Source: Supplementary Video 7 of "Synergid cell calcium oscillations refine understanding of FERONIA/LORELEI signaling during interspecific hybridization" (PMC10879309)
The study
The authors image calcium in the synergid cells, which flank the egg in the ovule, as they meet pollen tubes of the same species, of other species or of a mutant. Females are wild type or signalling mutants.

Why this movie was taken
It is the wild-type Arabidopsis thaliana female crossed with wild-type Olimarabidopsis pumila pollen, the more distantly related of the two foreign species tested. Pistils were pollinated, cut open and laid on pollen growth medium, then imaged on a confocal microscope. The synergids express the FRET calcium sensor Yellow Cameleon 3.6 (MYB98:YC3.60), read as the YFP/CFP ratio, higher when calcium rises. Pollen tubes carry LAT52:dsRED (red). The blue-to-yellow patch is probably the ratio within the drawn synergid region; the paper does not explain this palette or the magenta background. Single panel, label at the bottom. Methods state 10 s between images (361 frames, about 1 h if none were dropped); no printed clock or scale bar.

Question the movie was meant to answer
What does the synergid calcium signal do when a pollen tube of another species arrives, and what becomes of the tube and synergids?

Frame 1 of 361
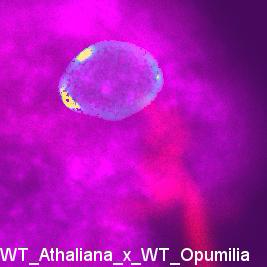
The two synergids sit beside the egg at the micropylar end of the ovule, where they attract a pollen tube and then help decide whether it bursts. In A. thaliana, they secrete LURE peptides that guide the tube in. The arriving tube is sensed through the receptor kinase FERONIA with its partner LORELEI, and the synergids answer with cytosolic calcium oscillations that last until the tube bursts [PMC4160995]. Normally the tube then stops and ruptures, freeing two sperm, and the receiving synergid degenerates. If this dialogue fails, as it often does with tubes of related species, the tube can keep growing inside the embryo sac without bursting [PMC4792959]. The cross asks whether an A. thaliana synergid still responds to, and opens, an O. pumila tube.

At the start, the foreign tube has already been attracted: its dsRED-filled cytoplasm runs in from outside the ovule, broadens or bends at what is probably the micropyle, and fades close to the synergids. Its tip is out of focus, so contact cannot be confirmed. The YC3.60 ratio is low to moderate over most of the synergid region, with a few high patches along its drawn edge. A single image cannot tell whether this is resting calcium or one phase of an oscillation already running; the edge patches could be local calcium or weak sensor signal exaggerating the ratio. The tube looks intact, with no burst visible.

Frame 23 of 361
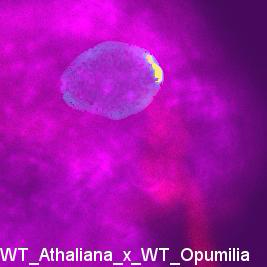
The synergids fire a strong calcium pulse, so they are already responding while the foreign tube is at the micropyle. The YC3.60 ratio falls within the first minute to a low floor, begins to rise on the flank nearer the tube just before 2 minutes, and ten seconds later is saturated around nearly the whole edge, with the interior about three times above the floor. Within another half minute the saturation has gone, leaving the region moderately raised. A weaker rise then saturates only the tube-side flank at about 3.3 minutes and is shrinking now. Such a steep rise and slower decay fit calcium entering the cytosol and being pumped out again. The surrounding tissue does not jump with the pulse, which argues against a focus shift. The opening level was therefore probably the tail of an earlier pulse.

That the rise appears first on the tube side suggests that entry starts near the tube, although weak sensor signal at the edge could exaggerate the ratio there.

The O. pumila tube keeps its course while its dsRED fades gradually, most in the shank outside the ovule. Cytoplasm moving forward, bleaching or defocus could each explain this. With no abrupt emptying or spreading of dsRED, discharge is not evident.

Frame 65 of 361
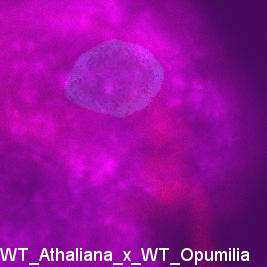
The synergids are now oscillating. Six calcium pulses pass in these seven minutes, at about 4.7, 5.8, 6.7, 7.7, 8.8 and 10.3 minutes, mostly one to one and a half minutes apart. Each climbs within ten to twenty seconds and decays over roughly half a minute; the present frame catches the tail of the last. The larger ones raise the whole region and saturate much of its edge, while the smaller ones mainly saturate the flank toward the tube. In the last pulse, that flank saturates ten seconds before the rise is greatest elsewhere, as in the first pulse.

Bursts of entry followed by pumping fit this repeating shape, and drifting focus does not, because the tissue around the synergids does not change with them. The period is close to the roughly one-minute pulses in this study's same-species recording, so the O. pumila tube is probably being sensed in a similar way. Without a record from before the tube arrived, that cause remains an inference.

The O. pumila tube has not visibly advanced or discharged: its dsRED holds the same path and grows steadily fainter, without a step at any pulse.

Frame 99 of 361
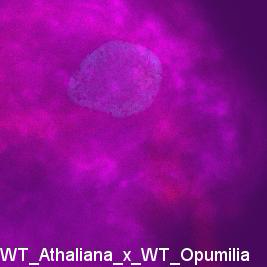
The synergids keep oscillating, with calcium pulses at about 11.5, 12, 13.2, 14.2, 15.2 and 16 minutes, again about a minute apart. They still involve the whole drawn region, but the last few concentrate more on the flank toward the tube, which saturates broadly while the opposite edge rises only slightly. The first of the set lifts little beyond that flank. This shift suggests that calcium entry is becoming more local to the tube side, or that the sensor signal there is weakening and exaggerating the ratio. The frame reached here lies in the trough after a pulse, so its low ratio does not mean that the response has stopped.

The O. pumila tube has lost more dsRED, especially outside the ovule, while a faint dsRED-like tint has appeared within the synergid region on the tube side. The drawn ratio covers this tint whenever calcium is high, so it is only seen in the troughs. It may be tube tip reaching the synergids, but background tissue at another depth remains possible. No sudden release of dsRED marks a burst.

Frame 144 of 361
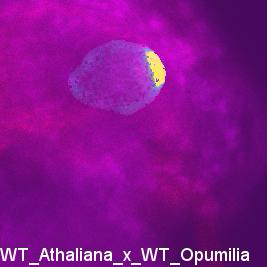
The synergids have fired about nine more calcium pulses in seven and a half minutes, at intervals of roughly half a minute to a minute and a quarter. They vary widely in size. The smallest raise little beyond the tube-side flank, whereas those near 21 and 22.8 minutes lift the interior to about three times its floor and saturate a broad zone on that flank, each lasting only ten to twenty seconds at full height. After the largest, the ratio stays low for almost a minute before the flank saturates again at the end. Irregular spacing and size are what calcium stores and channels that recover unevenly between bursts might produce, but this is a guess.

The saturated zone is becoming a compact patch on the flank toward the tube rather than a long thin rim. It lies off the point closest to the visible tube, so calcium may be entering where a part of the tube out of focus meets the synergid.

The tint inside that flank remains visible between pulses and disappears only because the drawn high ratio covers it, so its coming and going says nothing about tube movement. The O. pumila tube's dsRED is fainter along the same path, with no abrupt release at any pulse.

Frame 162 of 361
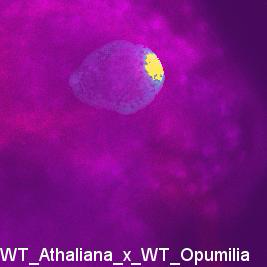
The synergids are adding a longer-lasting local calcium elevation to their pulses. For the first minute and a half the flank toward the tube stays saturated in every frame, fluctuating in size, and a pulse at about 25.2 minutes widens it while the rest of the region also rises. The patch then clears for about half a minute, from 25.5 to 26 minutes, returns within ten seconds, peaks near 26.3 and has since shrunk somewhat. The pulses remain about a minute apart; what has changed is that calcium on this flank no longer falls fully between most of them. Entry that outpaces pumping near the tube would fit, perhaps near the filiform apparatus, the infolded micropylar wall that meets the tube.

Returning to the same place favours signalling over random noise, but weak sensor signal at the edge could exaggerate small changes, and saturation hides the true amplitude.

The O. pumila tube shows no clear advance or burst: its faint dsRED remains along the same path, and the synergid region keeps its outline, with no visible collapse. In the clear interval, the dsRED-like tint is again visible beneath the patch.

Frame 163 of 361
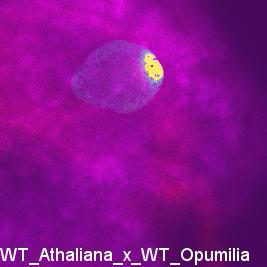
The synergids hold their locally raised calcium through this ten-second step. The saturated YC3.60 patch on the flank toward the tube keeps the same place and loses only about a seventh of its area, with a small notch and a few low specks, while the rest of the region stays low. This is within the fluctuation that the patch has shown from frame to frame.

The surrounding ovule tissue changes texture all at once, more than in any other step so far, which points to a shift in focus or sample position rather than a cell response. That the patch survives this shift favours a real local calcium elevation over a pure focus effect, though saturation could hide a change and weak edge signal remains possible.

The O. pumila tube's dsRED looks stronger again along its old path, including the shank outside the ovule. A discharged tube would not be expected to regain signal there, so part of the earlier fading was probably defocus. Neither tube burst nor synergid collapse is visible.

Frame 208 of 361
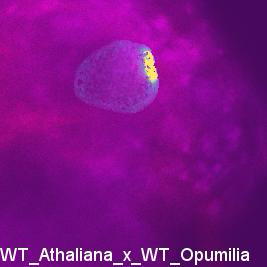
The synergids keep calcium raised at the flank toward the tube for minutes at a time, with rapid fluctuation on top. The saturated YC3.60 patch clears for about twenty seconds near 27.4 minutes, then stays present without a break from about 27.7 to 32.7 minutes, and clears briefly twice more, near 32.8 and 33.8. It refills within ten to twenty seconds each time. Weaker rises of the rest of the region continue, the clearest at about 29, 32 and 34.2 minutes, so the whole-region pulsing is damped rather than finished. Entry outpacing pumping at one site would fit, with much less calcium reaching the rest of the synergid cytoplasm than in the early pulses.

The synergid region has lost its pointed far end and drawn in slightly on the patch side. Early shrinkage is possible, but its outline probably follows sensor signal and focus, and a failing sensor at this edge could hold the ratio artificially high.

The O. pumila tube's dsRED falls back to its earlier faint level after the focus shift and is now barely traceable, its shank scarcely distinguishable from background tissue. The loss has been gradual, without a step, and no dsRED floods the synergids. Tube burst therefore remains undemonstrated.

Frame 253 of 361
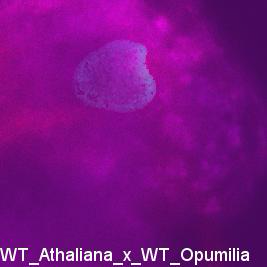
The synergids' calcium response is running down as a series of weakening pulses. The tube-side patch clears at about 35.2 and again at 36 to 36.5 minutes, but each time returns: a pulse at about 36.7 minutes still lifts the whole region and saturates the flank, a smaller one follows at 37.8, a weak one at 39, and a last trace near 41.2. It is absent now, at 42. The pulses are still about a minute apart until 39 minutes, so what declines is mainly their size, as if less calcium enters at each stimulus or the sensor reporting it is being lost.

The second possibility is real, because the synergid region has become notched exactly where the patch lay. Weak sensor signal there may have inflated the ratio and then dropped out, so the fall may not be wholly calcium. Local shrinkage or early degeneration is possible, but the rest keeps its outline and low ratio, so neither synergid has visibly collapsed.

The O. pumila tube remains barely traceable, with no dsRED spreading into the synergids, so the calcium decline cannot be tied to tube burst.

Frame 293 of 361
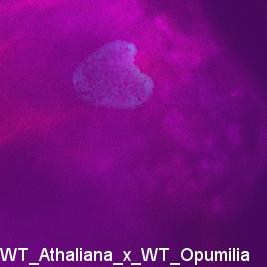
The synergids have fallen almost silent. For nearly seven minutes no frame shows the saturated tube-side patch, and the regular minute-scale pulses of the whole region have also gone, leaving only slight, shifting increases, mostly at the lips of the notch. Either calcium entry has stopped or the part of the cell that reported it no longer carries enough sensor.

The notch itself deepened within about a minute and then persisted and extended slowly, through several small focus changes. One synergid may be losing sensor-bearing cytoplasm there, by early degeneration or by being pushed aside by the tube, though drift out of focus could shrink the drawn region too. The rest persists, so neither possibility amounts to collapse of both cells.

A dsRED-like patch now fills the notch and holds its place. It may be an O. pumila tube tip, or locally released cytoplasm. The same site already carried a weaker tint beneath the sensor signal half an hour ago, so the retreating ratio region has at least partly uncovered it. Without a sudden spread, tube burst remains unproven.

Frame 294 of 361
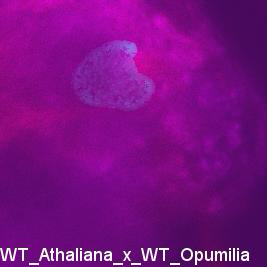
The synergids remain at low calcium through this ten-second step. The YC3.60 ratio rises slightly at both lips of the notch, but stays far below the earlier saturated response and is no larger than the flicker already seen there, so I would not call it a new calcium pulse.

The reddish patch in the notch becomes brighter and more sharply bounded, while the synergid region draws back very slightly beside it. Because the surrounding ovule tissue changes texture and shifts at the same moment, a small focus change probably explains much of this. Still, the patch gains more than its neighbours, which modestly favours a discrete dsRED-bearing structure, such as the O. pumila tube tip or a pocket of its cytoplasm, over uncovered background tint. It stays confined to the notch and does not flood the synergids, so there is no sign of a burst in this step, and the rest of the synergid region is intact.

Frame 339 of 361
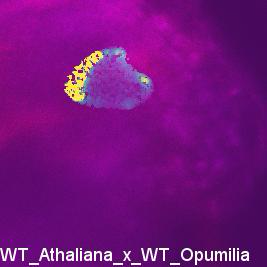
The synergids enter a second calcium phase, slower than the pulses of the first forty minutes. YC3.60 stays low until about 52 minutes, when one lip of the notch begins to rise and briefly saturates at 52.5; from about 53 it is raised continuously, with a weaker rise at the other lip. By 55 minutes a second focus has begun on the opposite flank. Within the next minute the two join along the edge as one saturated band, largest at about 55.8 minutes, and the high ratio then shifts to the far flank, where it stands now while the first lip has fallen back. The interior also rises, by roughly half, but stays far below saturation.

The change lasts minutes rather than seconds and travels around the periphery, which is slow for a simple calcium wave. It could be loss of calcium control in a failing cell. In this study's same-species recording, a final surge instead fills almost the whole synergid region for about twenty seconds, just as tube dsRED spills beside it. Here the speckled patches and the edge drawing in behind them also suggest failing sensor signal inflating the ratio, so degeneration, thinning cytoplasm and defocus all remain possible.

The dsRED-like patch stays confined to the notch without flooding the synergids, so O. pumila tube burst remains unproven, and most of the synergid region persists.

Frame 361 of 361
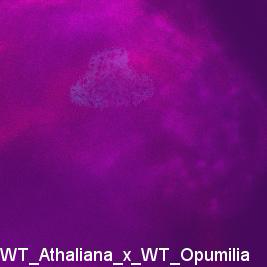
The synergids lose their last strong calcium signal and end the hour with a low, grainy YC3.60 ratio throughout. On the flank opposite the notch, the saturated response shrinks to one corner by about 57 minutes and is gone by about 57.7; the lips of the notch have already fallen. Only a small, unsaturated rise follows near 59.5 minutes. Calcium removal could explain this decline.

The edge again draws in where the ratio had saturated, while the interior becomes fainter and more speckled. That favours weakening sensor signal, from early degeneration with loss of cytoplasm, bleaching or defocus, although a general calcium fall could contribute. In the same-species recording the region also turns low and speckled and shrinks, but abruptly, after the tube bursts; in the feronia recording it turns grainy with no visible burst, so this appearance alone does not prove degeneration. Much of the outline remains, so complete synergid collapse is not shown.

The dsRED-like patch stays confined to the notch, probably marking O. pumila tube material. The recording therefore shows early, repeated calcium pulses, a tube-side elevation, and one slow late rise, but neither tube burst nor degeneration of a synergid is demonstrated.

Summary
Synergids attract pollen tubes and, in same-species A. thaliana crosses, sense their arrival through FERONIA and LORELEI. They answer with calcium oscillations until the tube bursts and the receiving synergid degenerates [PMC4160995]. Here an O. pumila tube has already reached the synergids' neighbourhood when recording begins, so A. thaliana attraction probably worked on it.

The synergids oscillate early. After strong pulses at 2 and 4.7 minutes, calcium spikes recur roughly every minute. The larger ones raise the whole region within ten to twenty seconds and decay over about half a minute; several start on the flank toward the tube. From about 24 minutes that flank stays high between most pulses, unbroken from 27.7 to 32.7 minutes, while the rest responds less. Pulses weaken from 36 minutes and end by about 41. After some ten quiet minutes, a slower rise starts at the notch and travels around the edge to the opposite flank (52–57.7 minutes). The ratio ends low and grainy. Sensor-bearing area shrinks, while the tube's dsRED fades smoothly without a visible burst.

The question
This movie answers the calcium part well and the fates poorly. The synergids do oscillate with the foreign tube present: frame 99 is a trough between pulses, frame 163 shows the tube-side elevation, and frames 293 and 361 low ratios. The pulses do not coincide with changes in surrounding tissue, and their timing resembles the roughly one-minute pulses of the same-species recording, so recognition of the tube is likely. Without a recording before arrival or an unpollinated control, the tube cannot be shown to cause them.

The fates are unresolved. In the same-species recording, burst is unmistakable: a surge fills the synergid region for about twenty seconds as dsRED spills beside it, and the region then shrinks. Nothing comparable appears here. The tube's dsRED is clear in frame 1 and nearly lost along that path by frame 293, but by a gradual decline. The synergid region is notched in frame 293 and smaller in frame 361, yet bleaching or defocus could explain this without degeneration. Continued growth of the tube, which other work finds in crosses between related species [PMC4792959], is not demonstrated either.

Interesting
1. The response changes from brief pulses of the whole region to a long elevation on one flank. Calcium entry could become concentrated near the filiform apparatus, or in one synergid; confidence is low to moderate, because weak edge signal could exaggerate it. Three-dimensional imaging of separate YFP and CFP signals, with a membrane marker and a calcium-insensitive sensor, would test this.

2. The region draws in where the ratio had saturated, at the notch and later on the opposite flank. Prolonged calcium elevation could precede local cytoplasm loss, but failing sensor signal could cause both changes; I have low confidence in a causal link. The feronia recording with O. pumila also shows a late surge in an already faint, grainy region, so such a surge need not mark a burst. A calcium-independent cytosolic marker and a viability dye, compared with unpollinated ovules under the same illumination, would separate these.

3. A confined dsRED-like patch occupies the notch in frames 293 and 361, and was faintly visible at that site from about 20 minutes. A second faint band on the far side of the synergids strengthens slowly over the first half hour without an advancing front. These may be parts of a tube passing the synergids at another depth, a pocket of released cytoplasm, or background; confidence is low. Tube membrane and sperm nuclear markers, imaged through depth, would distinguish an intact tip from discharge.

